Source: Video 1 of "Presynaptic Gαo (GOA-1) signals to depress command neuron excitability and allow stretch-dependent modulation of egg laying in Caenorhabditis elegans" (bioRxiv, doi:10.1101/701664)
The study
The authors use mutants, cell-specific transgenes, calcium imaging and behaviour recordings in adult Caenorhabditis elegans hermaphrodites to test what the G protein Gαo does in the egg-laying circuit, including the HSN command neurons, which synapse onto the vulval muscles.

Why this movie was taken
It is the wild-type control for HSN recordings in animals with altered Gαo signalling. The HSN reporter strain expresses GCaMP5 (calcium-sensitive) and mCherry (reference) from the nlp-3 promoter. Colour shows the GCaMP5:mCherry ratio, blue low to red high (bar at right), over a greyscale image of the worm. Single panel, after an opening title card. The caption says the recording is during an egg-laying active state, head at left, tail at right. The adult, about 24 h after late L4, moves freely between a coverslip and agar; stage and focus are adjusted by hand to follow the cell. Confocal, acquired at about 20 frames per second; playback speed and scale not stated. Only one of the two HSNs is imaged at a time.

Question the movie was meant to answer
How does HSN calcium vary over time in a freely behaving wild-type animal, and how does it relate to the animal's egg-laying behaviour?

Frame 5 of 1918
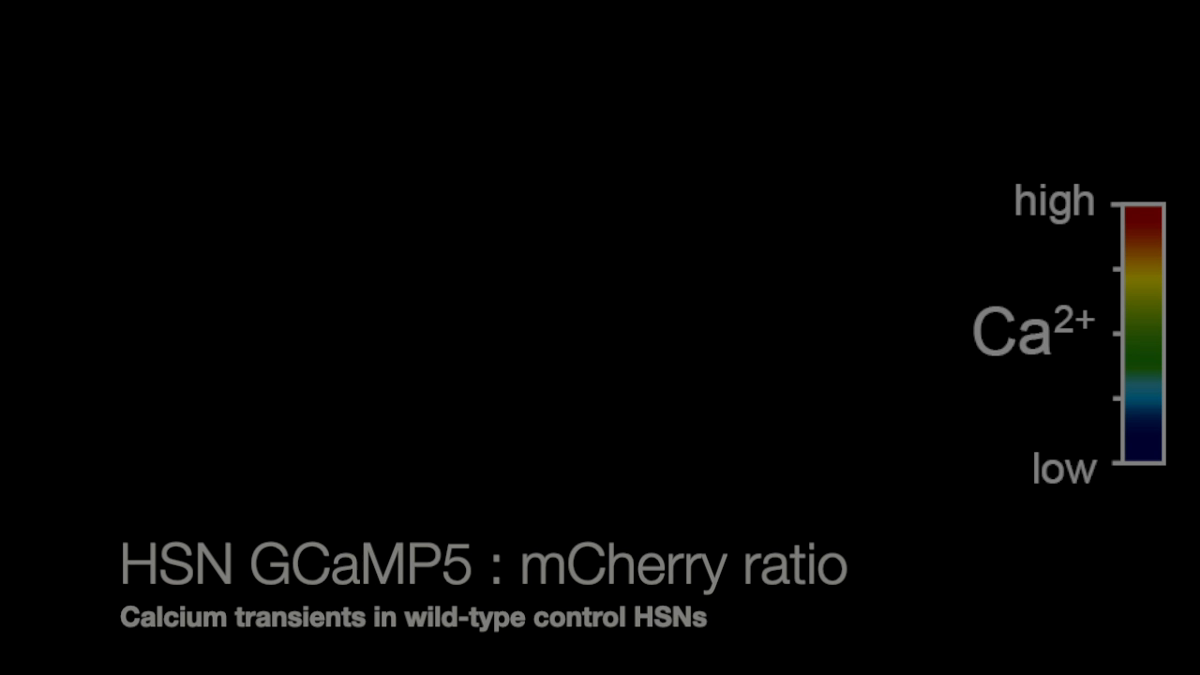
The HSNs are a left-right pair of serotonergic motor neurons that drive egg laying in the adult hermaphrodite. Each has a cell body near mid-body, just behind the vulva, and an axon that makes synapses onto the vulval muscles, alongside the VC neurons. From other work, HSN releases serotonin and NLP-3 neuropeptides, which make those muscles more excitable, so that they can contract strongly enough to open the vulva and expel eggs from the uterus. Worms alternate between quiet periods of roughly twenty minutes and active states of a few minutes, when HSN calcium transients tend to cluster into bursts. Gαo, activated by inhibitory receptors, normally restrains HSN excitability and transmitter release.

This wild-type animal therefore shows HSN firing with that brake intact. GCaMP5 brightens when calcium enters the depolarised neuron, while mCherry does not respond to calcium, so their ratio largely cancels movement and focus changes as the worm crawls. The test is whether transients come singly or in bursts, and how they line up with egg release.

The neuron's present state is unknown: only the title and calcium scale are showing, with no worm yet. The active state comes from the caption and has still to be seen.

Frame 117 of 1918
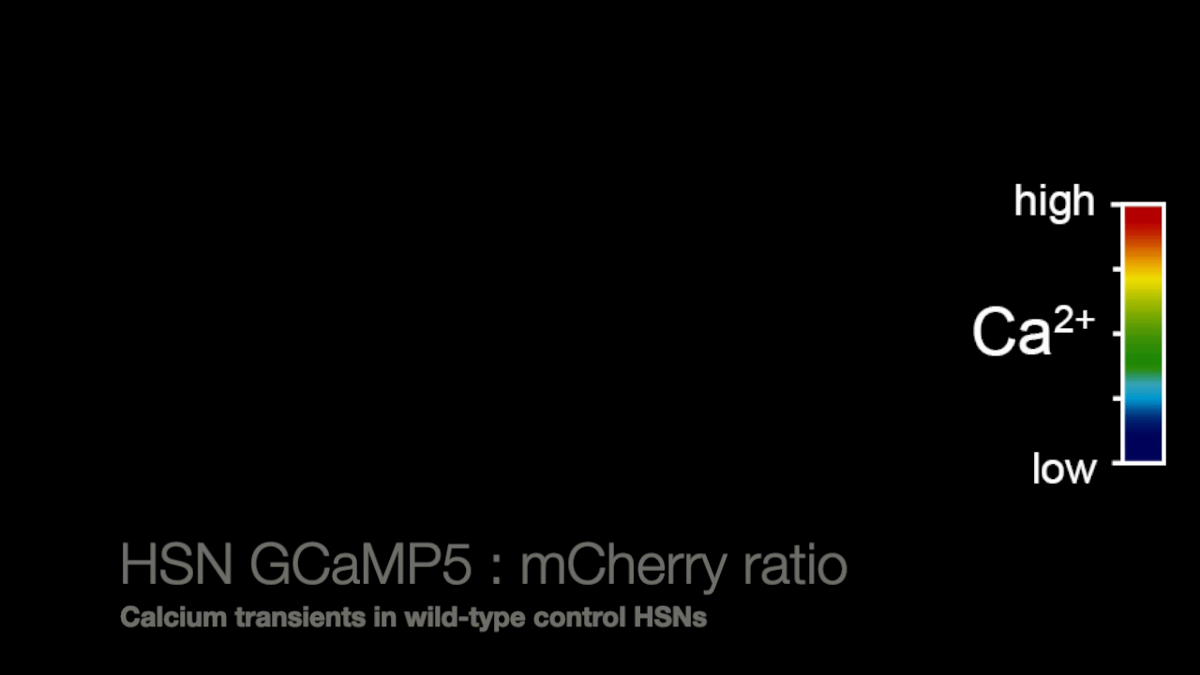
The HSN has still not been shown: the title card is fading and only the calcium scale remains, so this interval says nothing about the neuron's activity or whether the worm is laying eggs. The absence of signal here is not a silent HSN.

When the worm appears, the ratio will need a baseline before any rise can be called a transient. The scale carries no numbers, so it can rank calcium levels within this one cell but cannot give concentrations. GCaMP5 also responds more slowly than the membrane voltage. Some other C. elegans motor neurons fire calcium-mediated action potentials (PMC9120479); if HSN does too, closely spaced spikes could merge into a single prolonged rise, so each calcium peak need not be one spike.

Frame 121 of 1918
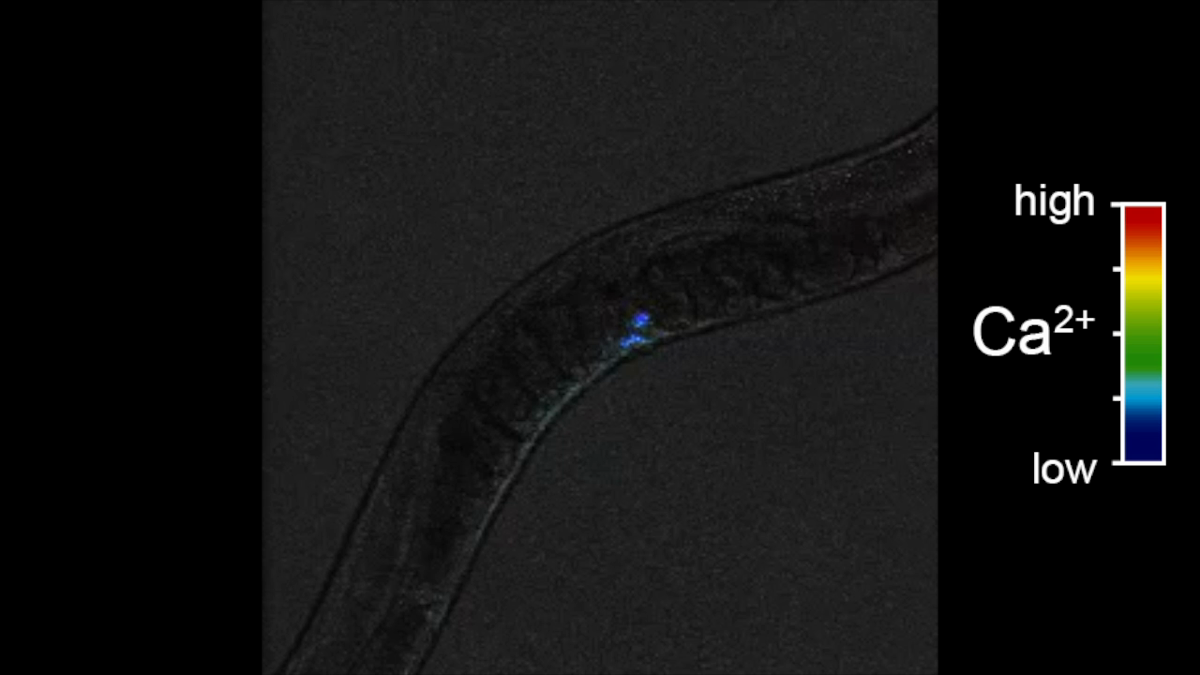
The imaged HSN is at low calcium as the recording opens, so it is probably between transients: an egg-laying active state does not require HSN to be depolarised continuously. The GCaMP5:mCherry ratio is near the bottom of the scale in two small neighbouring spots at mid-body, against the ventral side. The rounder, more lateral spot is probably the cell body, and the one nearer the ventral edge probably its axon or synaptic region by the vulva. Both are low, with no sign that calcium has risen in one compartment alone. Fainter signal along the ventral edge toward the head could be the axon running forward in the nerve cord, but it is too weak to separate from background.

The body wall muscles hold the worm in a crawling bend, with the vulval side on the inside of the curve. No egg is visible outside the worm. This gives a provisional baseline for judging later rises.

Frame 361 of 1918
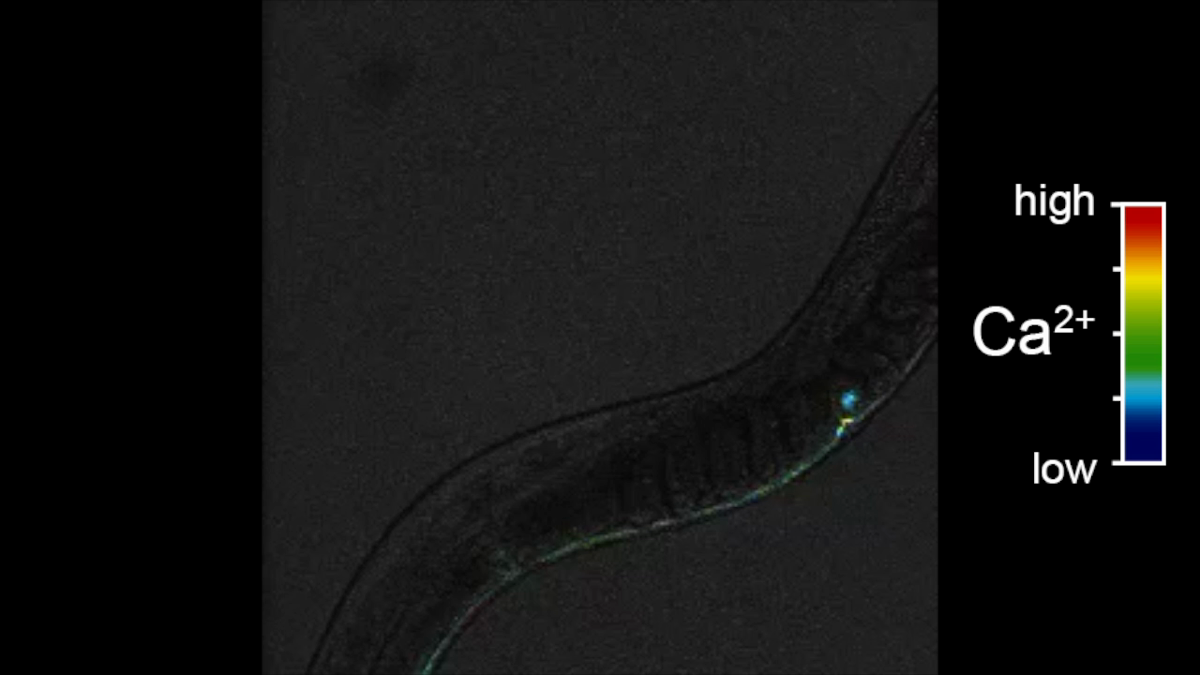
The HSN has begun its first calcium transient of the recording, so it has probably just fired after a long quiet stretch. Its ratio stays near the bottom of the scale until frame 329. The presumed synaptic region leaves baseline first, at 333, and is at mid-scale by about 337 to 341 while the cell body is still low; the cell body rises modestly from 345. By 361 the synaptic region reads in the upper-middle of the scale. The thin ventral line toward the head also reads higher, which strengthens its identification as the axon, though its dim pixels are noisy.

A rise in all these compartments suggests depolarisation opening voltage-gated calcium channels throughout the neuron; whole-neuron imaging elsewhere finds soma, vulval synapses and distal axon peaking together (PMC10081309). The synaptic lead of about ten frames need not mark where firing starts. Soma peaks persist when the axon is cut (reviewed in PMC10081309), so thin processes probably just fill faster and climb higher, having more membrane per volume.

Bending alone is an unlikely cause, since the ratio stayed low through earlier bends. Transmitter release is plausible, but no egg is visible outside the worm yet.

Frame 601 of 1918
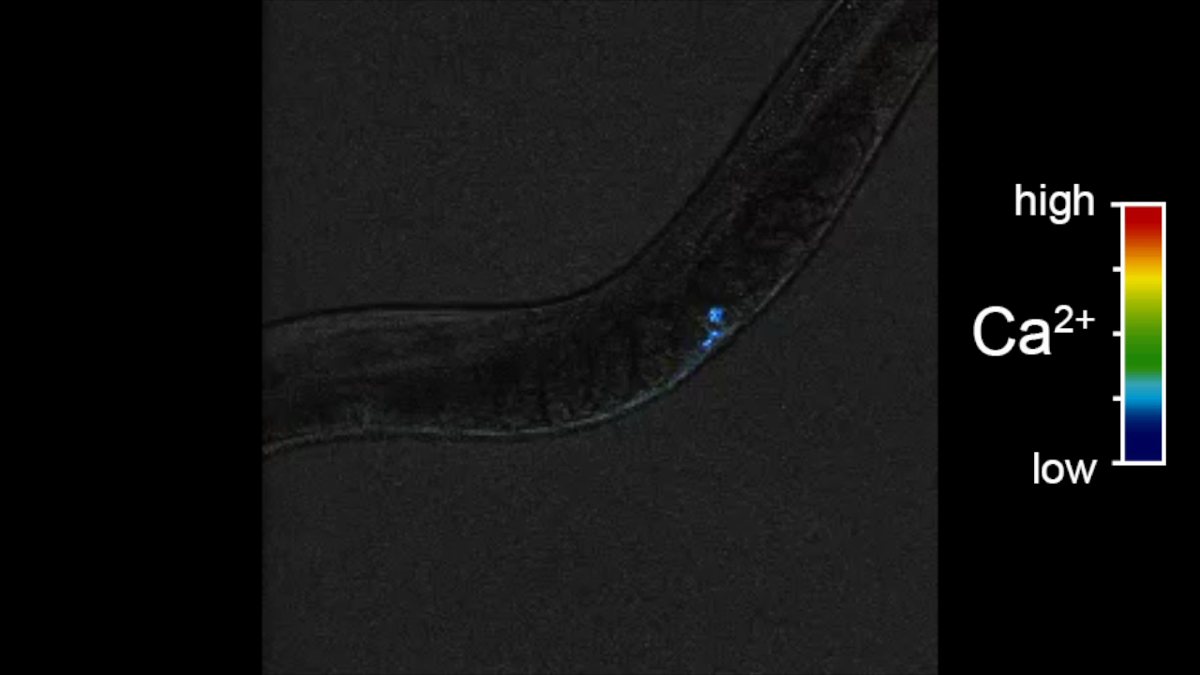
The worm lays two eggs on the back of this HSN transient, the first direct evidence here of the active state. The vulva is clear at frame 417, and by 421 two rounded, granular eggs lie together against it, too suddenly for the crawling worm to have come up to them; by 481 they trail toward the tail as it crawls on. They appear about 85 to 90 frames after the calcium onset, roughly four to five seconds if each movie frame is one acquired frame.

Release comes after the calcium peak but while both compartments are still raised, as expected if HSN transmitter primes the vulval muscles rather than directly timing each contraction. In other work, HSN calcium peaks about two seconds before release, and VC and vulval muscle calcium peak at release itself (PMC5142809). The cell body has fallen most of the way by 441, while the synaptic region stays clearly raised until about 489; from 521 to 601 both are low but still slightly above their opening level.

In other work, egg passage triggers uv1 cells to release tyramine, which inhibits HSN (PMC5142809). Here the synaptic region was already lower at 401, before eggs appeared, so repolarisation and calcium clearance probably began the decline.

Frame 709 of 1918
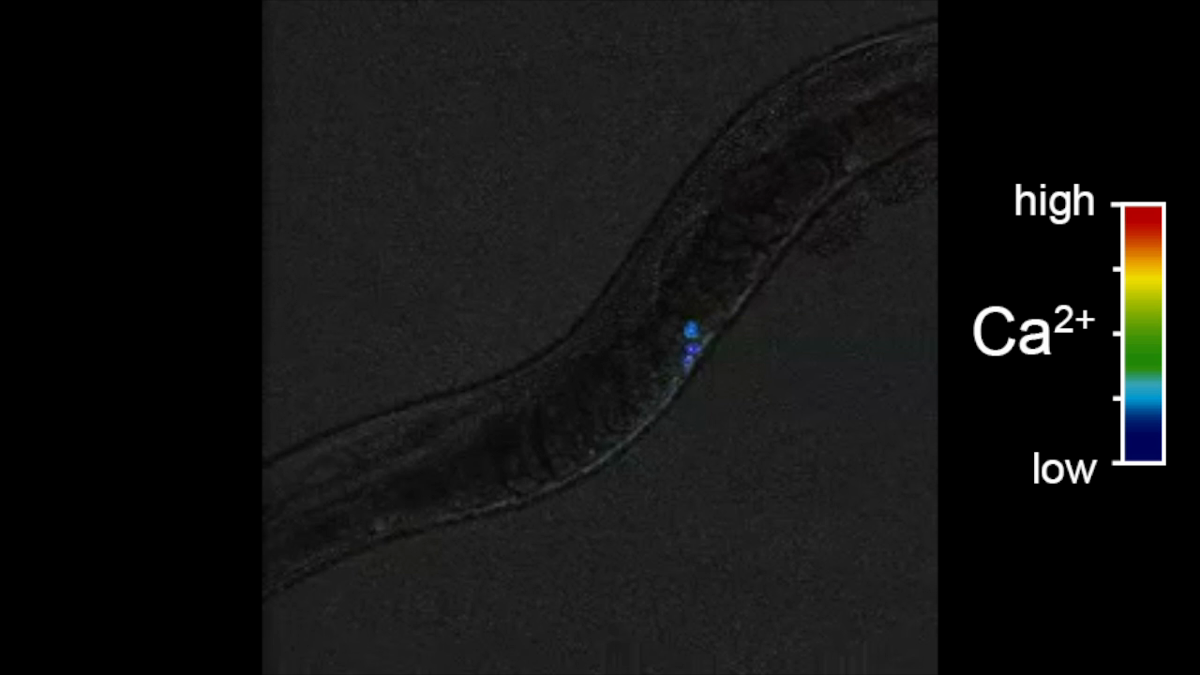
The HSN finishes settling after its first transient and stays quiet. The synaptic region returns to its opening level by about frame 700, while the cell body is near the bottom of the scale but still slightly above its own starting level. The brake on excitability, to which Gαo probably contributes, may be holding the neuron below threshold, but low calcium alone cannot separate inhibition from lack of excitatory drive.

The worm has probably backed up and then paused. The head end comes into view at about 617 to 645, and eggs that were out of view behind the worm at 601 return on its ventral side, tailward of the vulva, by about 650. They then stay at roughly the same distance from HSN, with a slight increase by 709 as forward crawling resumes. They are most likely the pair laid earlier, met again; no detected HSN rise accompanies them, which makes a new laying unlikely.

The bright, low-ratio cells in the head are probably other neurons that express from the nlp-3 promoter. The ventral line runs on toward them, which supports an HSN axon in the nerve cord, though their processes may contribute.

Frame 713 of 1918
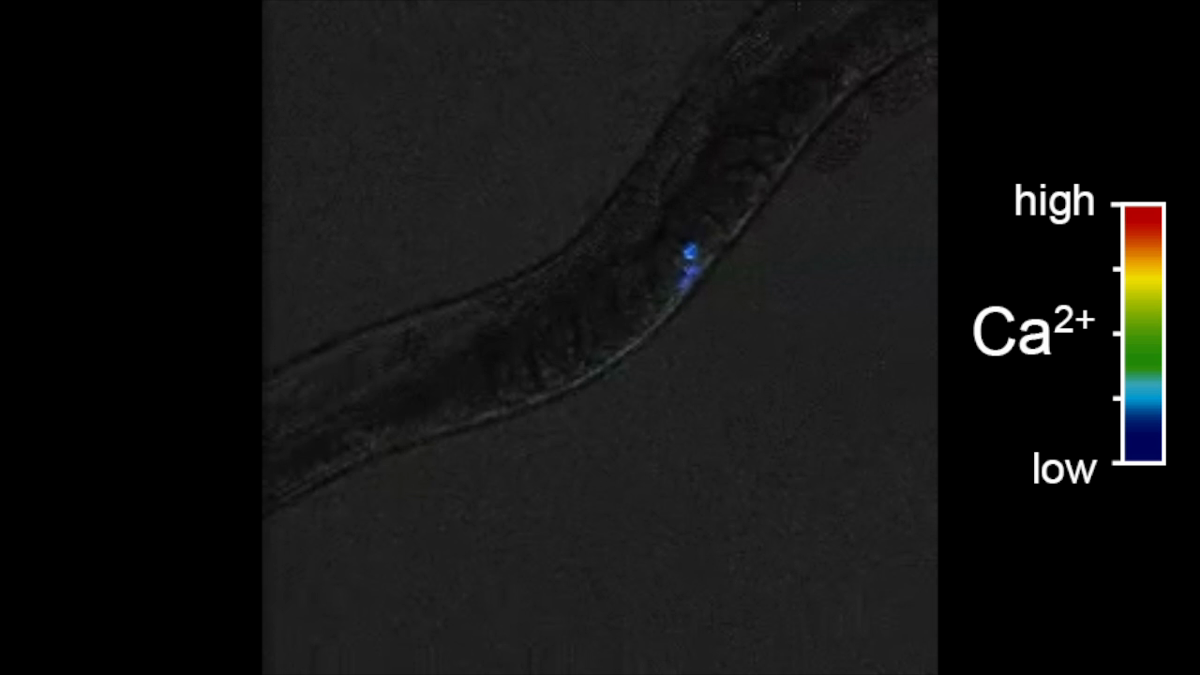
The HSN remains at rest over these few frames, with no sign that a second transient has started. The cell body and presumed synaptic region both stay near the bottom of the ratio scale, and the small differences are within flicker. No new egg appears at the vulva. The earlier cluster shifts together with the worm, so most of the displacement is stage adjustment rather than crawling.

The resting pattern does help in reading the first transient. The synaptic region now sits at or slightly below the cell body, whereas during the transient it rose well above it. That larger rise was therefore not a fixed offset between compartments, and it fits stronger calcium entry or less dilution in the thin processes. The interval is too brief to show whether HSN is being actively inhibited or simply lacks excitatory drive.

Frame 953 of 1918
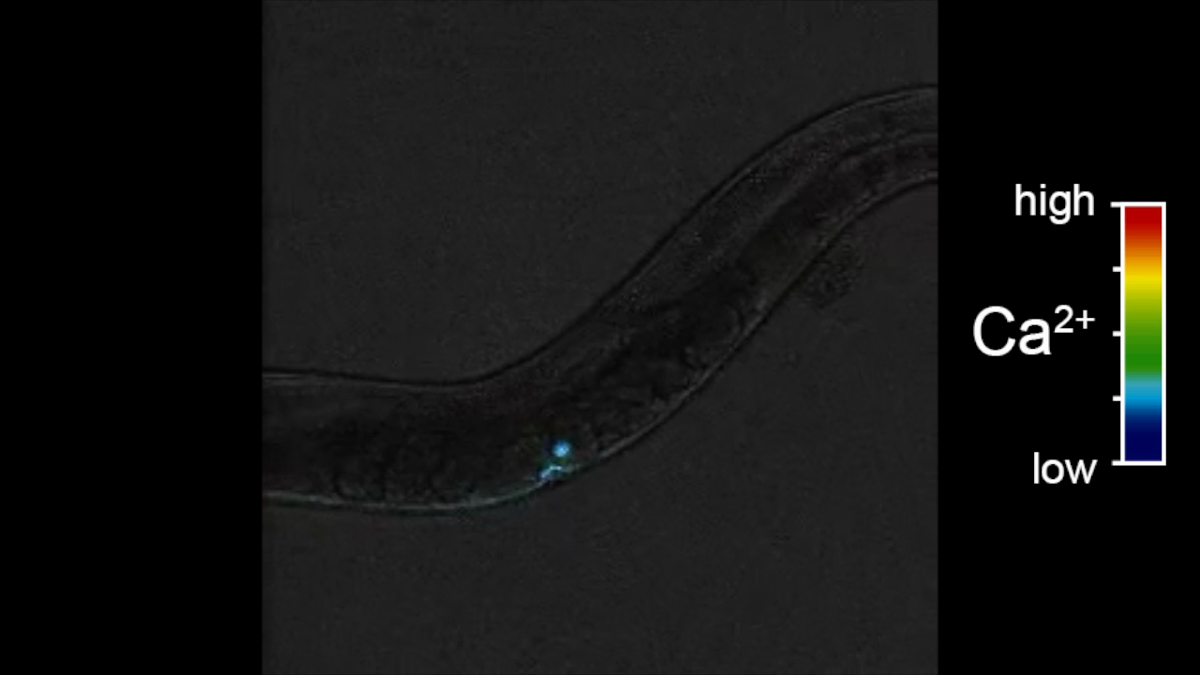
The HSN fires again, and the worm lays another egg, so the active state now shows two transients, each paired with egg release. Both compartments are still low at frame 757 and both have begun to rise by 761. By 769 to 781 the synaptic region reaches the upper-middle of the scale, while the cell body rises less, repeating the stronger response in thin processes.

The vulva is clear at 849; at 853 a single egg stands end-on from it, just emerging, and by 857 it lies flat against the body, then trails tailward. Release again comes about 90 frames after onset. The vulval region is then passing from the outer side of a bend toward the next ventral bend, when the adjacent body wall muscles are still fairly relaxed, a phase in which egg-laying activity begins in other work (PMC5142809).

The synaptic region comes off its peak by about 797, so the first decline needs no feedback from egg passage. It then holds a plateau through release and drops clearly at about 869, some 16 frames after the egg appears. Feedback could contribute to that drop, but so could clearance, and uv1 calcium in other work peaks later, about two seconds after an egg (PMC5142809). The cell body stays raised longer, probably because its larger volume clears calcium slowly; its early fall before the synaptic region in the first transient shows that this order is not fixed. By 953 calcium is low again, slightly above rest.

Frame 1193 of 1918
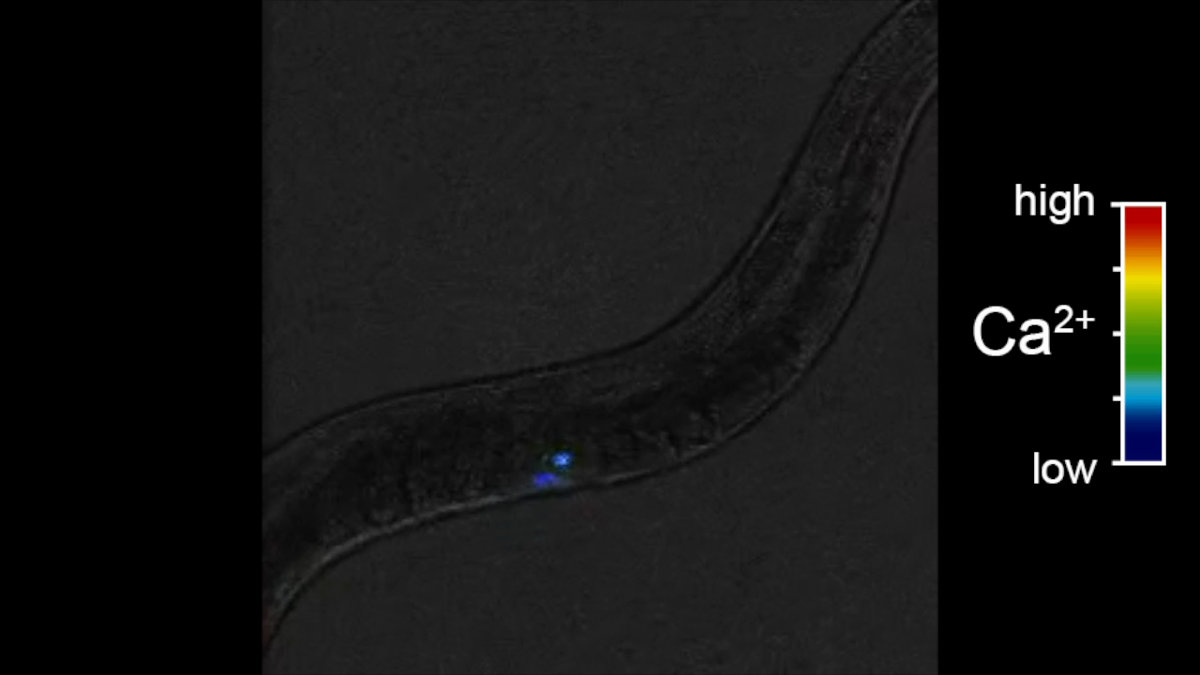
The HSN returns close to rest after its second transient, with no third one in this interval. The synaptic region falls first, reaching the bottom of the scale by about frame 1040 to 1070. The cell body declines more gradually, flickers upward around 1013 to 1065 without a matching synaptic rise, and by 1193 is near the bottom, only slightly above its level at the start of the recording. This supports the earlier idea that the soma clears calcium more slowly, through its smaller surface relative to volume, though weak residual depolarisation could also hold it up.

No new egg appears at the vulva, and the last one is left behind as the worm crawls on. Rounded, egg-like outlines remain inside the body, so this pause is probably not due to an empty uterus; more likely the vulval muscles lack strong HSN drive. The body bends both toward and away from the vulval side without a matching rise in ratio, so ordinary crawling bends alone do not trigger HSN transients. Whether Gαo-dependent inhibition maintains the quiet cannot be told here.

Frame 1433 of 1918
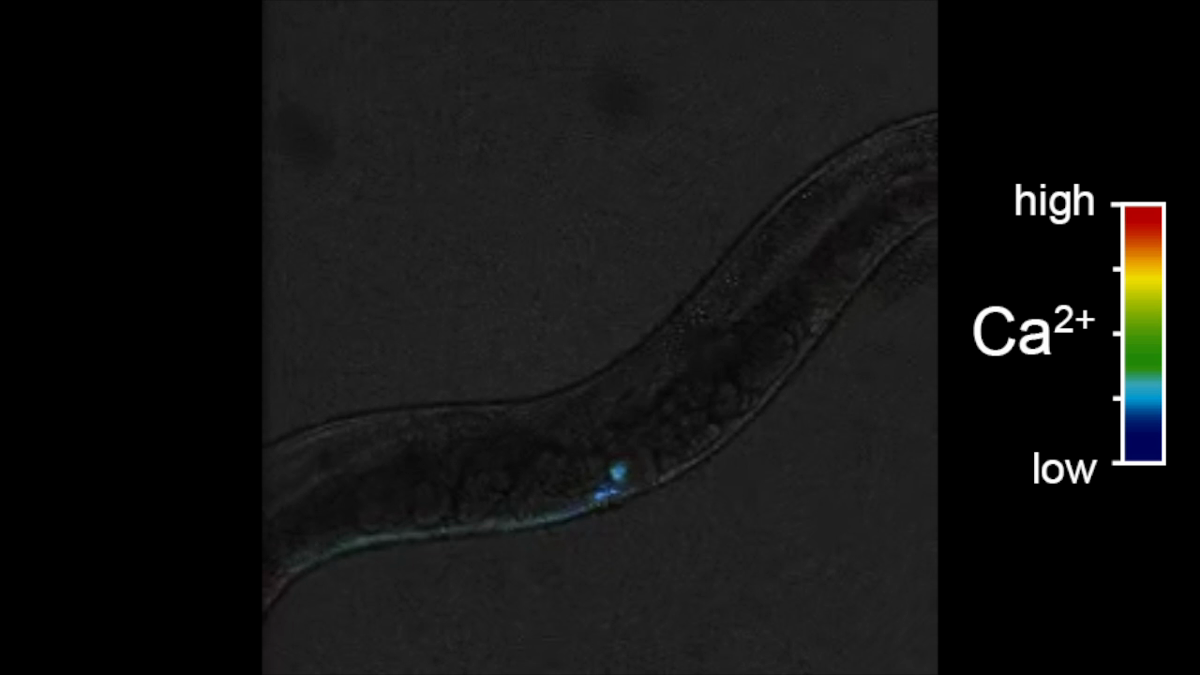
The HSN fires a third time and the worm lays one more egg, so all three transients seen so far are paired with egg release. Both compartments are still low at 1205 and rising by 1209; the synaptic region reaches the upper-middle of the scale, the cell body rises less, and the axon toward the head brightens.

The vulva is clear at 1301, a single granular egg stands end-on against it at 1305, and it lies flat by 1313 and trails toward the tail. Across the three transients the eggs appear about 85 to 100 frames after onset. That repeatable lag fits HSN priming the muscles, with their contraction coming later. In other work, almost every egg is laid during an HSN transient, but only about one transient in ten releases one (PMC5142809), so this is an unusually productive run.

Both compartments hold a plateau through release. The synaptic region turns down from about 1317, while the cell body holds until about 1357; both are low by 1433. The onsets lie about 430 to 450 frames apart, some 21 to 22 seconds if each movie frame is one acquired frame. That matches the spacing of about 20 seconds between transients within an active-state burst in other work (PMC5142809), so the three probably belong to one burst.

